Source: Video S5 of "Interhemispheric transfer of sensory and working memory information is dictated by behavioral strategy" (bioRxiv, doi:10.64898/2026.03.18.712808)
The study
The authors train head-fixed mice to compare two sandpaper textures, one touching each whisker pad, and image calcium activity over the dorsal cortex of both hemispheres, to study how information passes between hemispheres.

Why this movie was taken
It shows an example recording session in the DELAY task from mouse 3, classed as "passive" from its body movements in an earlier task. Neurons in superficial cortical layers express GCaMP6f (by transgene or AAV; which one for this mouse is not stated). One wide-field map, outlined in black, shows both hemispheres; front is probably up. Colour is ΔF/F, from -0.5% (dark blue) to 0.5% (white). The trials are correct rejections with non-matching textures (P100P1200; P100 rough, P1200 smooth): the mouse correctly does not lick. The first texture goes to the right whiskers (2 s), then a delay (typically 2 s), then the second to the left whiskers (2 s), then a response period. The printed clock runs from -2.95 to 7.80 s; time 0 is when the first texture stops moving. Acquired at 20 Hz; no scale bar is visible.

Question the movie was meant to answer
Where and when does activity change in each hemisphere over the trial, including while no texture is present?

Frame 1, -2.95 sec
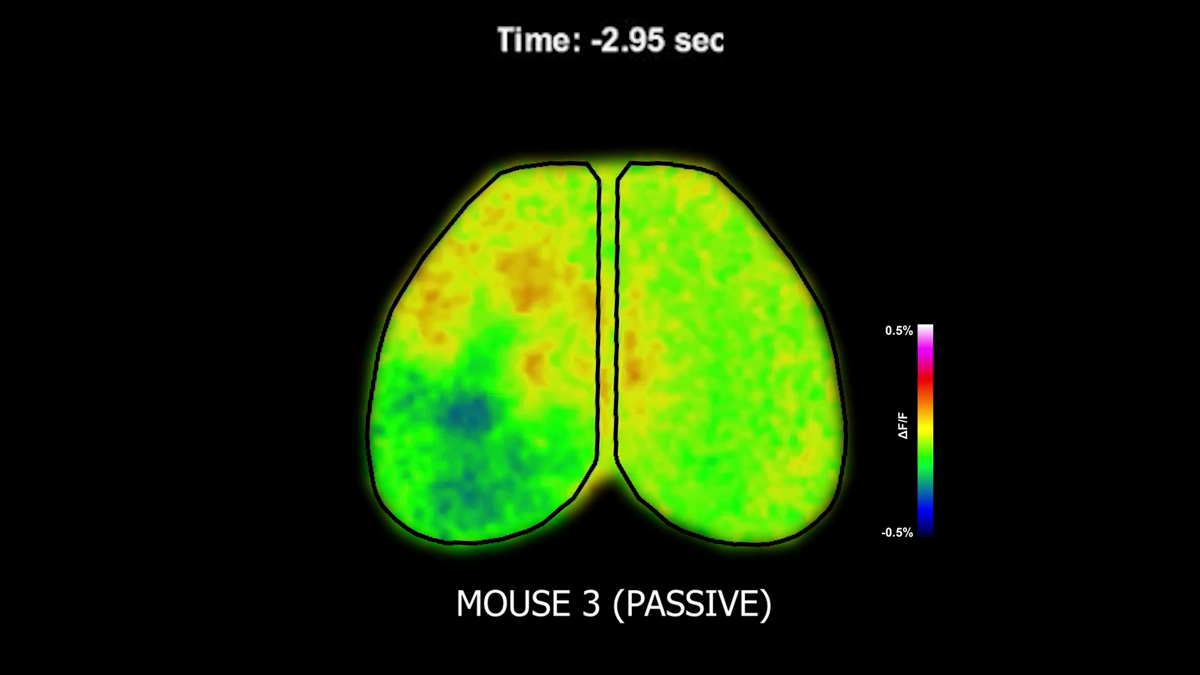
The two hemispheres of mouse dorsal cortex lie side by side, joined by callosal axons that cross the midline. Whisker afferents cross on their way up through brainstem and thalamus, so the right whiskers primarily drive the left barrel cortex (probably the hemisphere on our left, if the map is not mirrored) and the left whiskers drive the right. GCaMP6f brightens as calcium enters active neurons, so each spot reports pooled activity of superficial cell bodies and neuropil. To compare textures, the mouse must keep something of the first through the delay and combine it with the second, which reaches the other hemisphere. The task therefore probes where activity persists and whether it changes side.

At -2.95 s the first texture has not yet stopped at the whiskers, and cortex is close to baseline but not symmetric. The left hemisphere is slightly raised over frontal and medial areas, with a posterior-lateral dip to roughly -0.25%, deepest in or just behind the probable barrel field. The right is nearly flat, apart from a faint rise beside the midline. These deviations probably reflect ongoing activity or anticipation; a dip need not mean inhibition, since baseline choice or blood absorption could also produce it. No strong sensory response is visible.

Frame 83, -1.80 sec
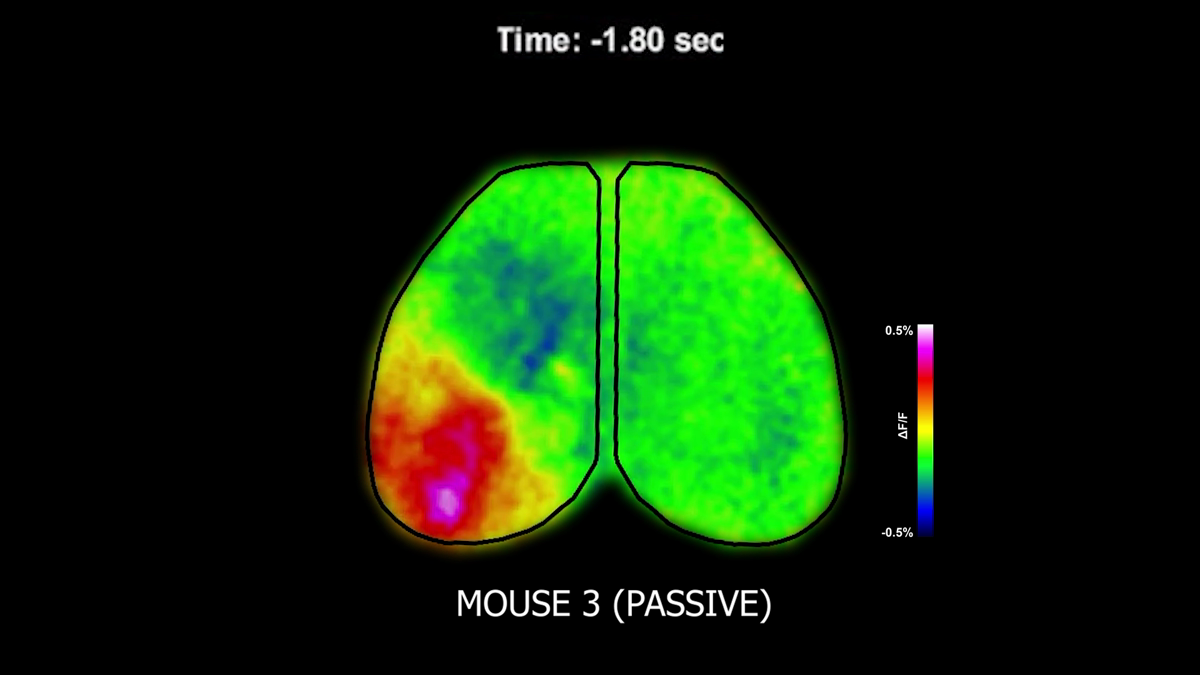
The left posterior-lateral cortex is switching on before the first texture has stopped at the right whiskers. From about -2.25 s its superficial neurons build activity steadily, reaching about 0.3% by -1.80 s with a posterior peak near 0.45%, while the right hemisphere stays near baseline. The peak lies behind the probable barrel field, in visual or posterolateral association cortex, so this is unlikely to be a simple touch response. The mouse may be expecting the texture, which always comes to the right first; hearing or seeing it approach could also drive one side. Sight is not certain: related texture tasks ran in the dark, with the texture hard to see, and posterior cortex still activated just before touch (PMC7142160).

Left frontal and medial cortex falls meanwhile to about -0.3%. Less motor drive in a quiet, waiting mouse could explain this, as could blood absorption, especially along the narrow, vessel-like trough near the midline. The map was nearly flat around -2.7 to -2.5 s, probably the ΔF/F baseline, so the earlier dip may partly reflect that choice of reference.

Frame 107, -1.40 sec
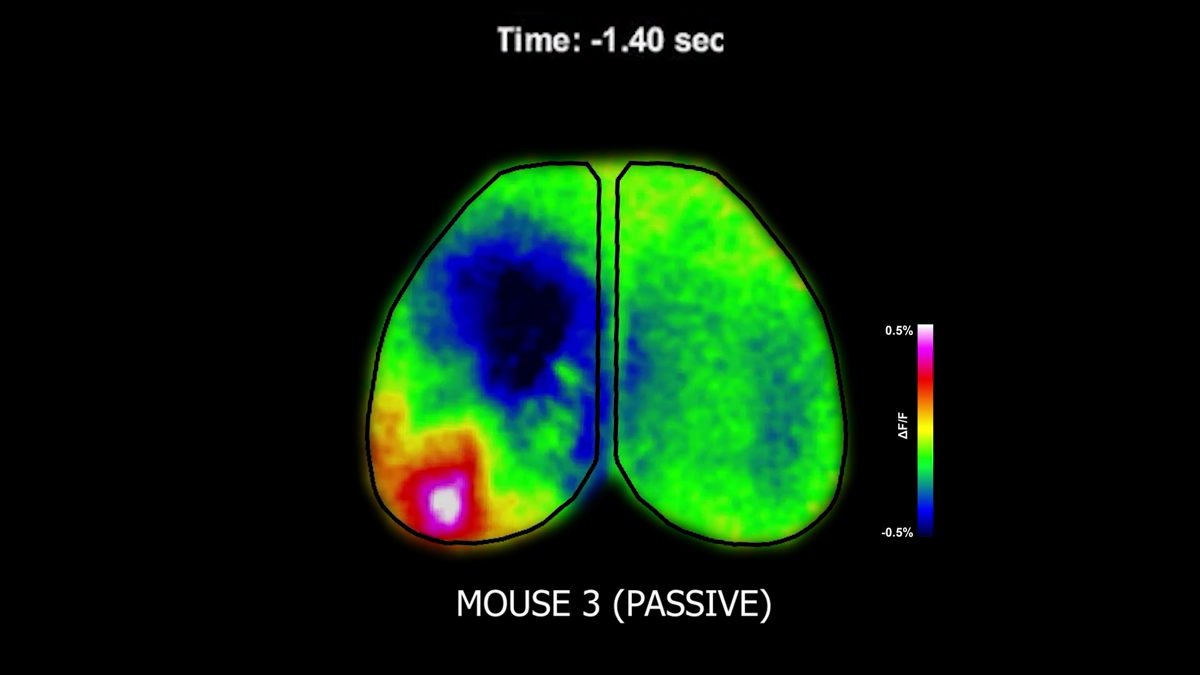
The left hemisphere splits into opposing zones: a small posterior focus stays strongly active while frontal and medial cortex falls sharply. Posterior neurons reach the 0.5% ceiling by about -1.75 s and hold there, but the surrounding response shrinks, and the probable barrel field drops back toward baseline. Touch-driven activity is therefore still not evident. Sustained expectation of the coming texture in posterior association cortex could hold this focus up, as could a visual drive confined to a small part of the visual field; the movie cannot separate them.

The frontal-medial fall steepens after -1.70 s, spreading over probable motor and limb sensory cortex and reaching the -0.5% floor. This speed fits neurons reducing their firing as GCaMP6f calcium decays, perhaps through withdrawn excitation or local inhibition. Because the right hemisphere dips only faintly, general stillness, suggested earlier, is a weaker explanation; the change looks tied to the side of the stimulus. Blood absorption could still contribute, particularly in the narrow strip along the midline.

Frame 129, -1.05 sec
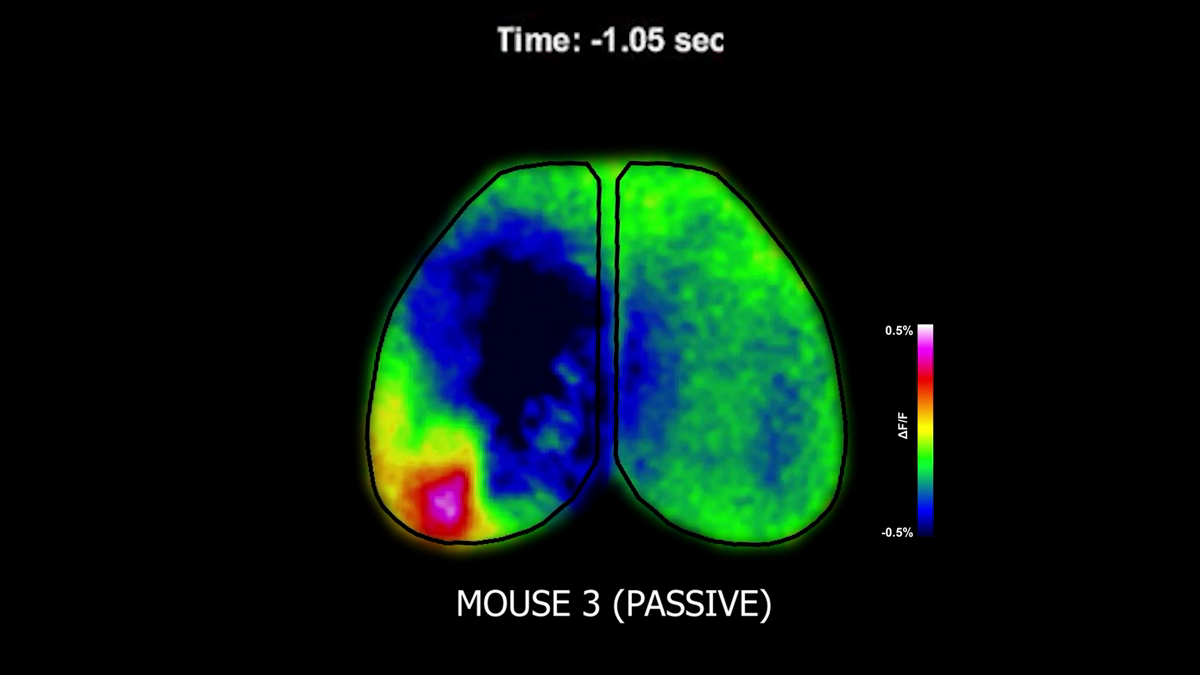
Dorsal cortex on both sides first recovers slightly, then drops, and the left loses most. Up to -1.20 s the left frontal-medial trough becomes shallower while the right hemisphere drifts up toward baseline. Within the next 0.15 s both fall together: the trough returns to the -0.5% floor and spreads back into probable retrosplenial and medial parietal cortex, and the right medial strip sinks to about -0.35%.

A change shared this widely suggests a common input, such as an arousal or movement-related shift; blood volume or brain motion could mimic it. This qualifies the earlier note: the trough is strongly left-sided, but part of the fall is bilateral, so a quieter state remains possible. Suppression is also plausible, since posteromedial and retrosplenial areas opposite the texture fell between cue and touch in a related task (PMC7142160).

The left posterior focus slips from the ceiling to about 0.4%, and its surround fades, perhaps because the same drop is superimposed on a continuing response. The probable barrel field also falls, so there is still no clear touch response.

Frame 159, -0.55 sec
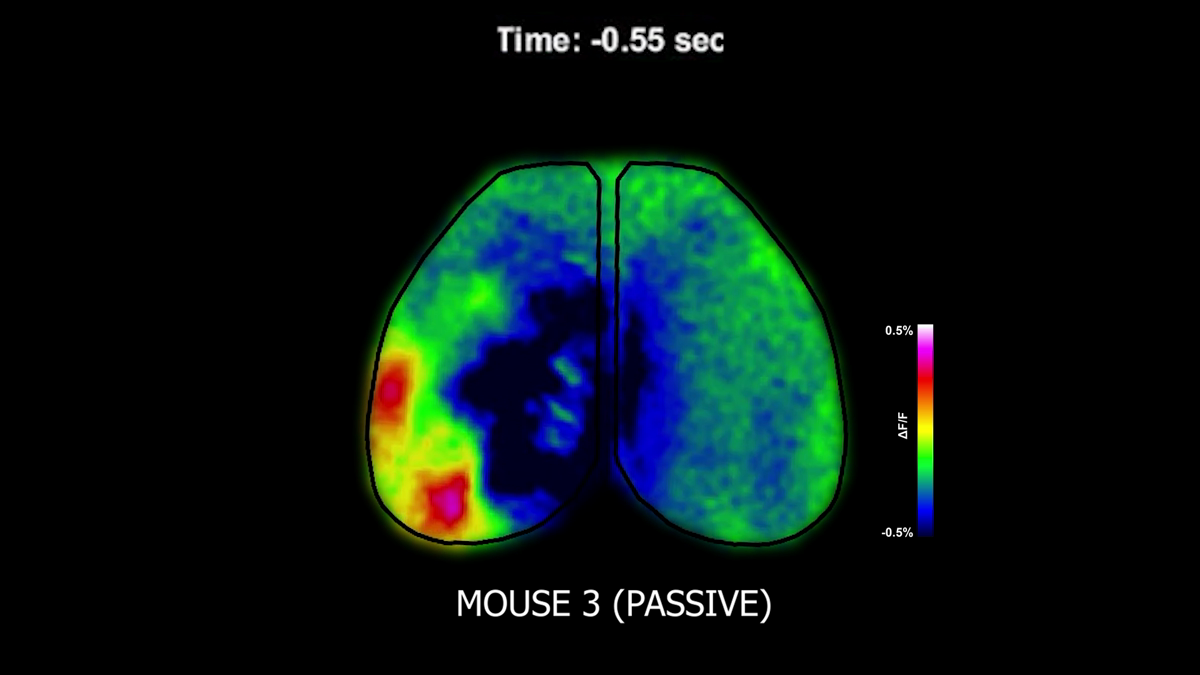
The left hemisphere now activates where touch should arrive, though perhaps before contact. From about -0.90 s, neurons at its lateral edge, in probable barrel cortex or neighbouring secondary somatosensory cortex, build activity to roughly 0.25% by -0.70 s and 0.3 to 0.35% by -0.55 s. The side and place fit whisker afferents firing as the texture nears the right whiskers. In a related task, however, first contact came on average about 0.33 s before the stop and barrel cortex began to rise before it (PMC7142160), so this early part may be expectation.

A frontal patch emerges almost together with it, climbing from about -0.35% to only about -0.1% by -0.70 s. It may be whisker motor cortex: barrel cortex excites this area directly in mice, but the mouse's own whisking could also drive it.

The right hemisphere shows no matching focus, so any callosal relay is too weak to see here. After -0.65 s it falls broadly, its medial strip reaching the -0.5% floor, while the left medial trough deepens and the posterior focus weakens. This second bilateral drop supports a shared, state-related or haemodynamic component beneath the local responses.

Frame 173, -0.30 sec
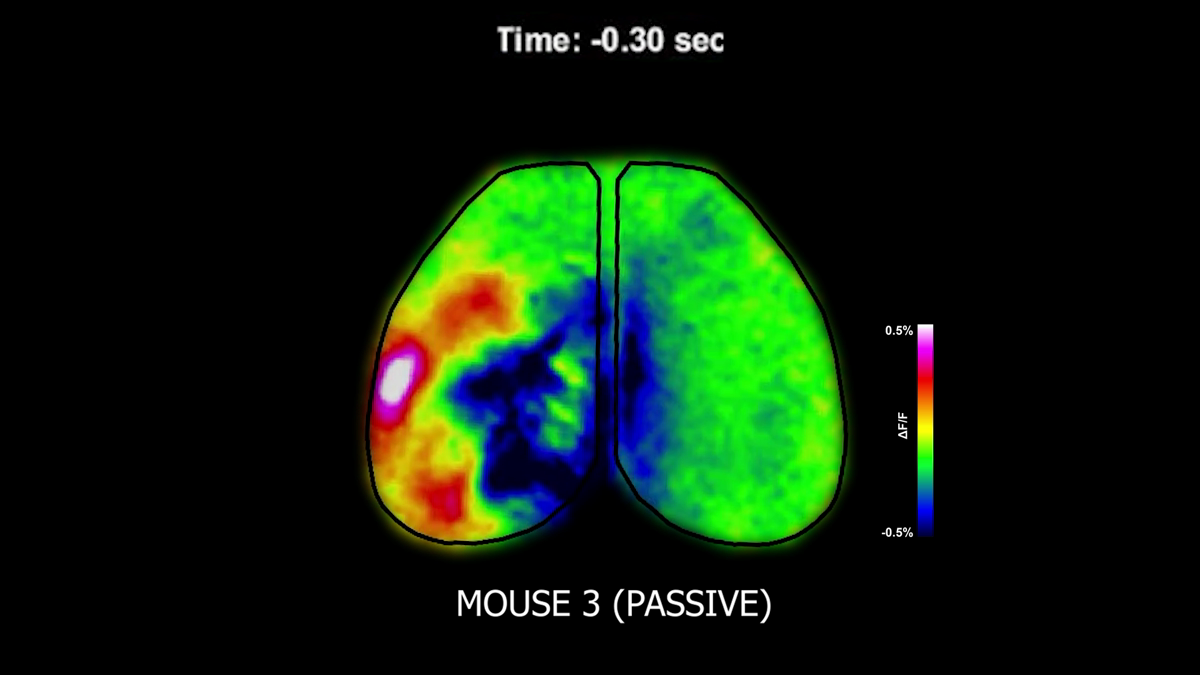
Touch-related activity in the left hemisphere strengthens as the first texture nears its stop, probably because whiskers now meet the sandpaper, and any whisking against it, recruits more afferents. Neurons in the lateral focus climb from about 0.35% to the 0.5% ceiling between -0.40 and -0.35 s. The frontal patch rises from about -0.1% to 0.25% and expands until it nearly joins the lateral focus. Their joint growth fits sensory and motor cortex exciting each other, but the patch lies rather lateral for whisker motor cortex, so face or forelimb sensorimotor areas are also possible.

Right lateral and frontal cortex also rises, but evenly and only by about 0.1%, ending just below baseline with no matching focus. This looks like the shared state or blood-related dip reversing, rather than callosal touch. The left foci gain more than this, so most of their rise is local. The posterior focus weakens slightly despite the shared upswing, as if the pre-contact posterior response gives way to touch cortex, while both medial troughs shrink but stay near the floor.

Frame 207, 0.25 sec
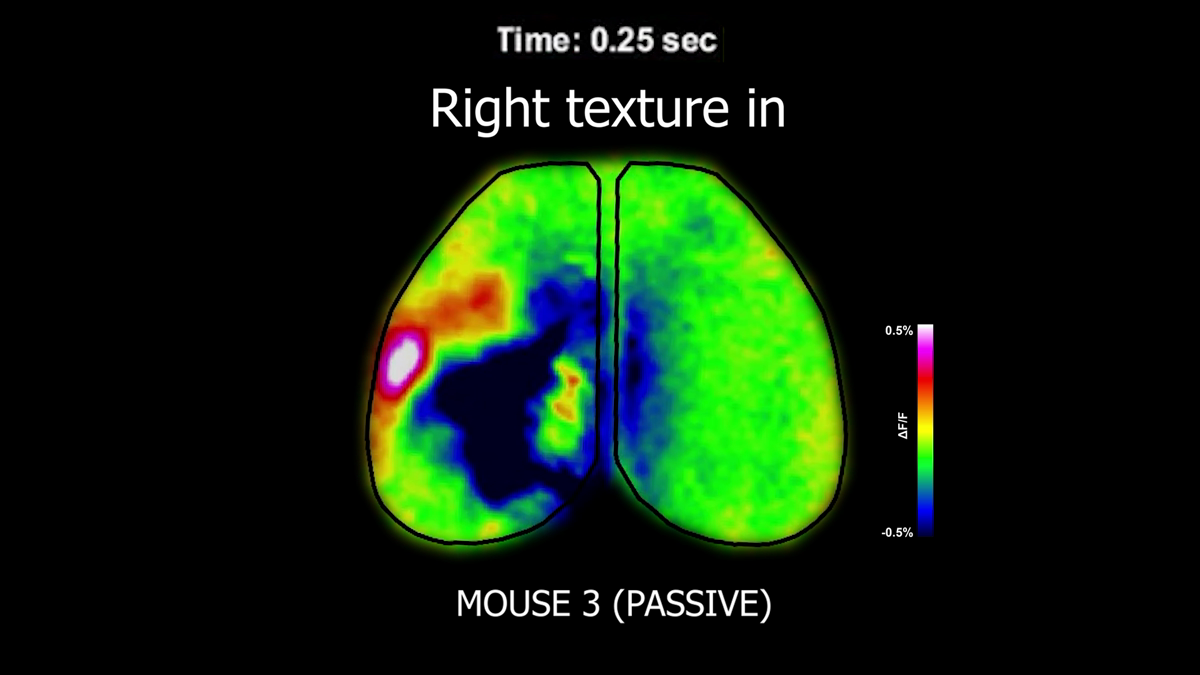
Left-hemisphere touch activity peaks as the first texture stops, then contracts. Neurons in the lateral focus recruit their surroundings until about 0 s, when the area at the ceiling is largest, and the frontal patch joins them, its lateral part climbing to roughly 0.4%. By 0.25 s the focus has shrunk, though its core stays at the ceiling, and the patch has slipped to about 0.25%. Adapting whisker afferents and cortical inhibition could explain this as contact becomes steady.

Between 0.15 and 0.25 s the trough spreads abruptly toward the lateral focus, at the floor across probable trunk and parietal cortex and medial visual areas. The right hemisphere falls only slightly, so most of this drop is left-sided, perhaps surround suppression or a delayed blood-volume rise. The posterior focus fades nearly to baseline, consistent with an approach-related response ending as the texture stops.

A small medial parietal or retrosplenial patch instead rises to about 0.25% and largely holds. It may be a separate association response, but its jagged edges leave vessel or motion effects possible. The right hemisphere still forms no matching focus.

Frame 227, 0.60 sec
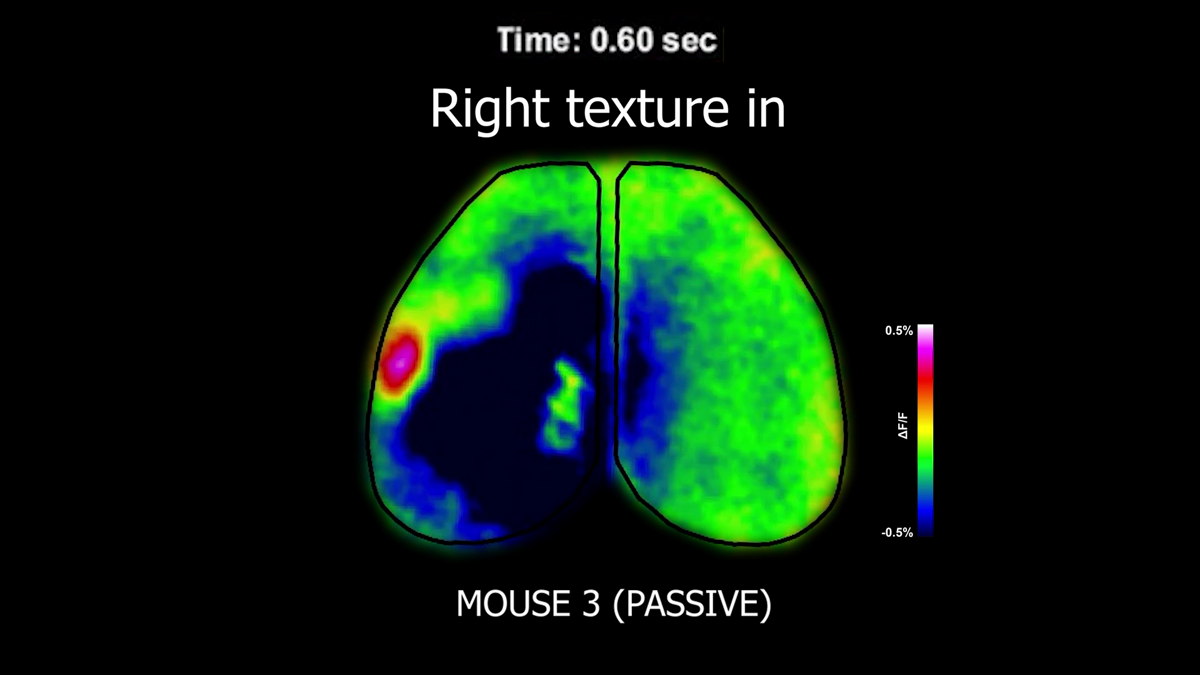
Left-hemisphere touch activity keeps declining although the first texture is still in place, consistent with whisker afferents adapting to steady contact and the mouse whisking less against it. Neurons in the lateral focus slip from the ceiling to about 0.4%, while the frontal patch sinks roughly to baseline. Its stronger decline suggests the early motor or face-area response is more transient than the sensory one.

The trough spreads across most of left medial, parietal and visual cortex. Posterior-lateral cortex, active earlier while the texture approached, falls below baseline, to about -0.3%. Suppression after that drive could explain this, as could delayed blood-volume absorption.

Both hemispheres briefly rise around 0.50 s, then fall by 0.60 s, again indicating a shared state or blood component. The right hemisphere otherwise changes little and forms no focus. The medial patch fades and follows this shared swing with its jagged outline unchanged, which weakens the earlier idea of a separate association response.

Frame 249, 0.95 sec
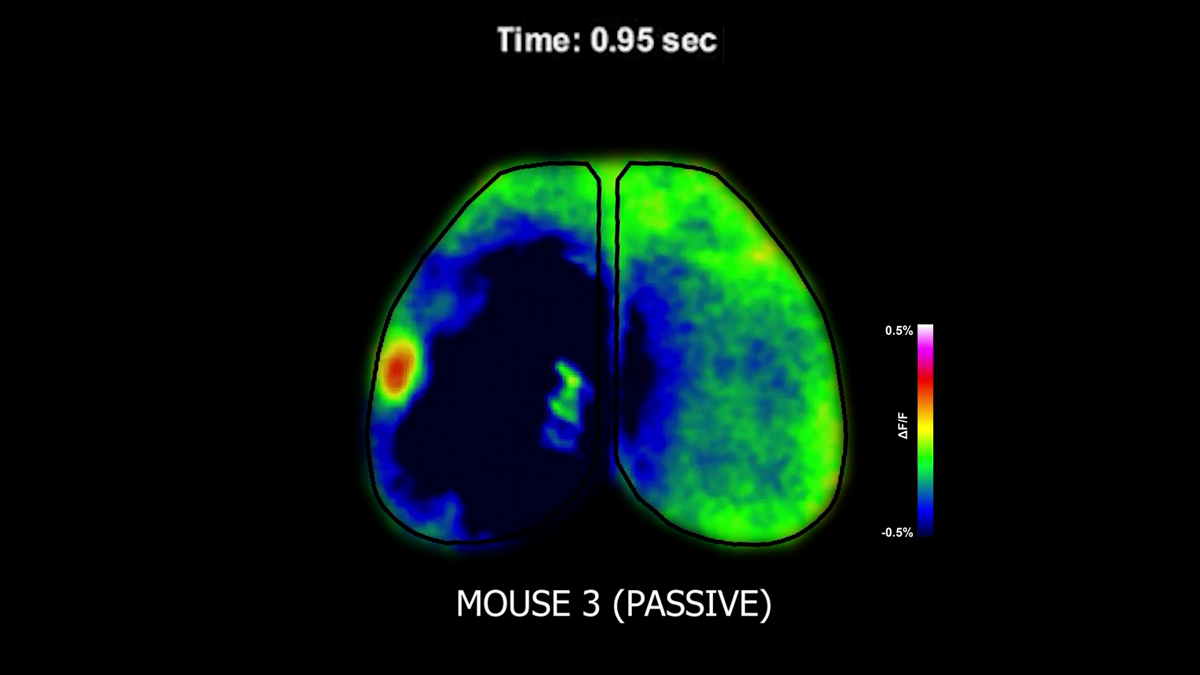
Touch-related activity in the left hemisphere fades further while the first texture probably still rests on the right whiskers. The label "Right texture in" disappears between 0.90 and 0.95 s, but a presentation lasts 2 s from the stop, so this need not mark withdrawal. Neurons in the lateral focus roughly halve their signal, from about 0.4% to 0.2%, which fits adaptation to steady contact or less whisking. GCaMP6f takes hundreds of milliseconds to decay, so part of the remaining signal may be trailing calcium; with contact probably continuing, it is not evidence of memory.

The frontal patch drops from near baseline to about -0.4%, leaving the focus isolated and supporting its more transient response. The floor-level trough spreads forward and laterally into that territory, perhaps through local suppression or delayed blood-volume absorption.

The right hemisphere forms no matching focus. Its central and parietal cortex sinks modestly, mostly between 0.80 and 0.90 s, while frontal and lateral cortex hold steadier. So far there is no visible transfer of activity to the right side.

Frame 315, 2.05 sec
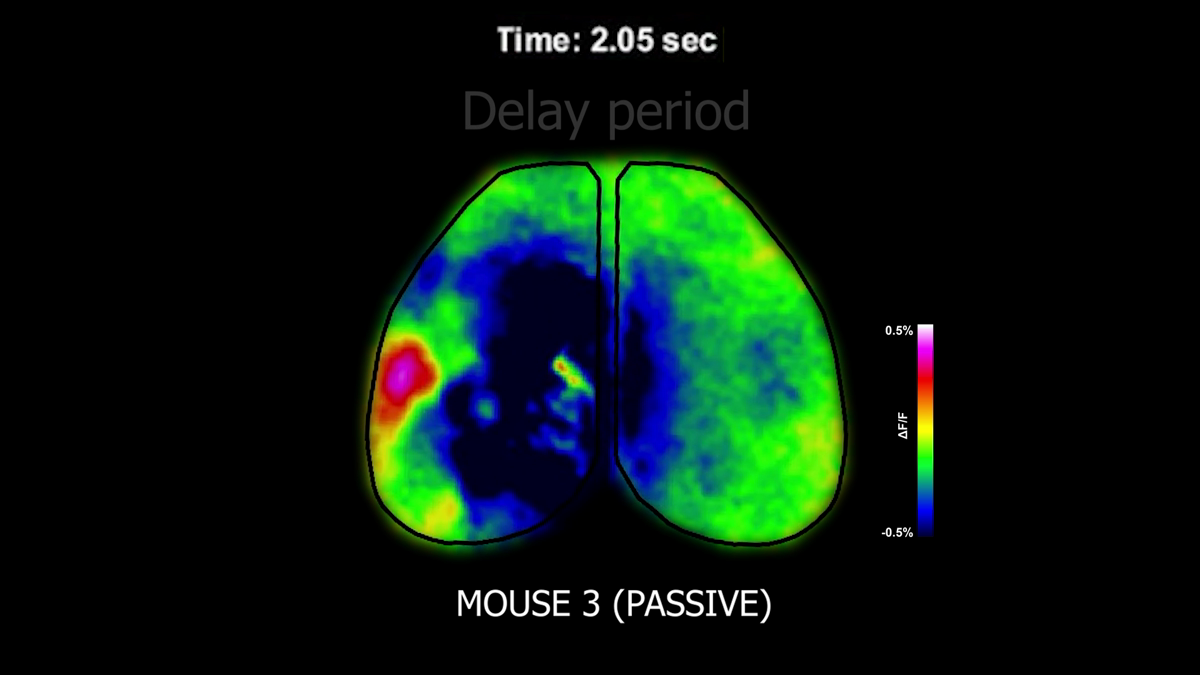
Left-hemisphere touch cortex fades to a low, then switches on again as the delay begins, and activity spreads back from it toward posterior cortex. First both hemispheres sink: by about 1.20 s the trough at the floor covers some four-fifths of the left hemisphere and part of the right medial strip, and the lateral focus falls from about 0.2% to below 0.1%. Apart from a partial rebound around 1.50 s shared with the right, it stays low until 1.70 s, consistent with adaptation plus a shared state or blood-related swing. Both hemispheres rise by 1.90 s, but from there to 2.05 s the right barely changes while the left focus climbs from about 0.25% to near 0.4%, so this later growth is local.

The cortex behind the focus rises next, to about 0.2%, and the posterior pole follows from about -0.3% to about 0.1%, still behind the focus. This order suggests touch cortex passing activity to posterior association cortex. The timing also fits whiskers slipping free as the 2 s presentation ends, so it is more likely an offset response than memory. The right hemisphere still forms no matching focus.

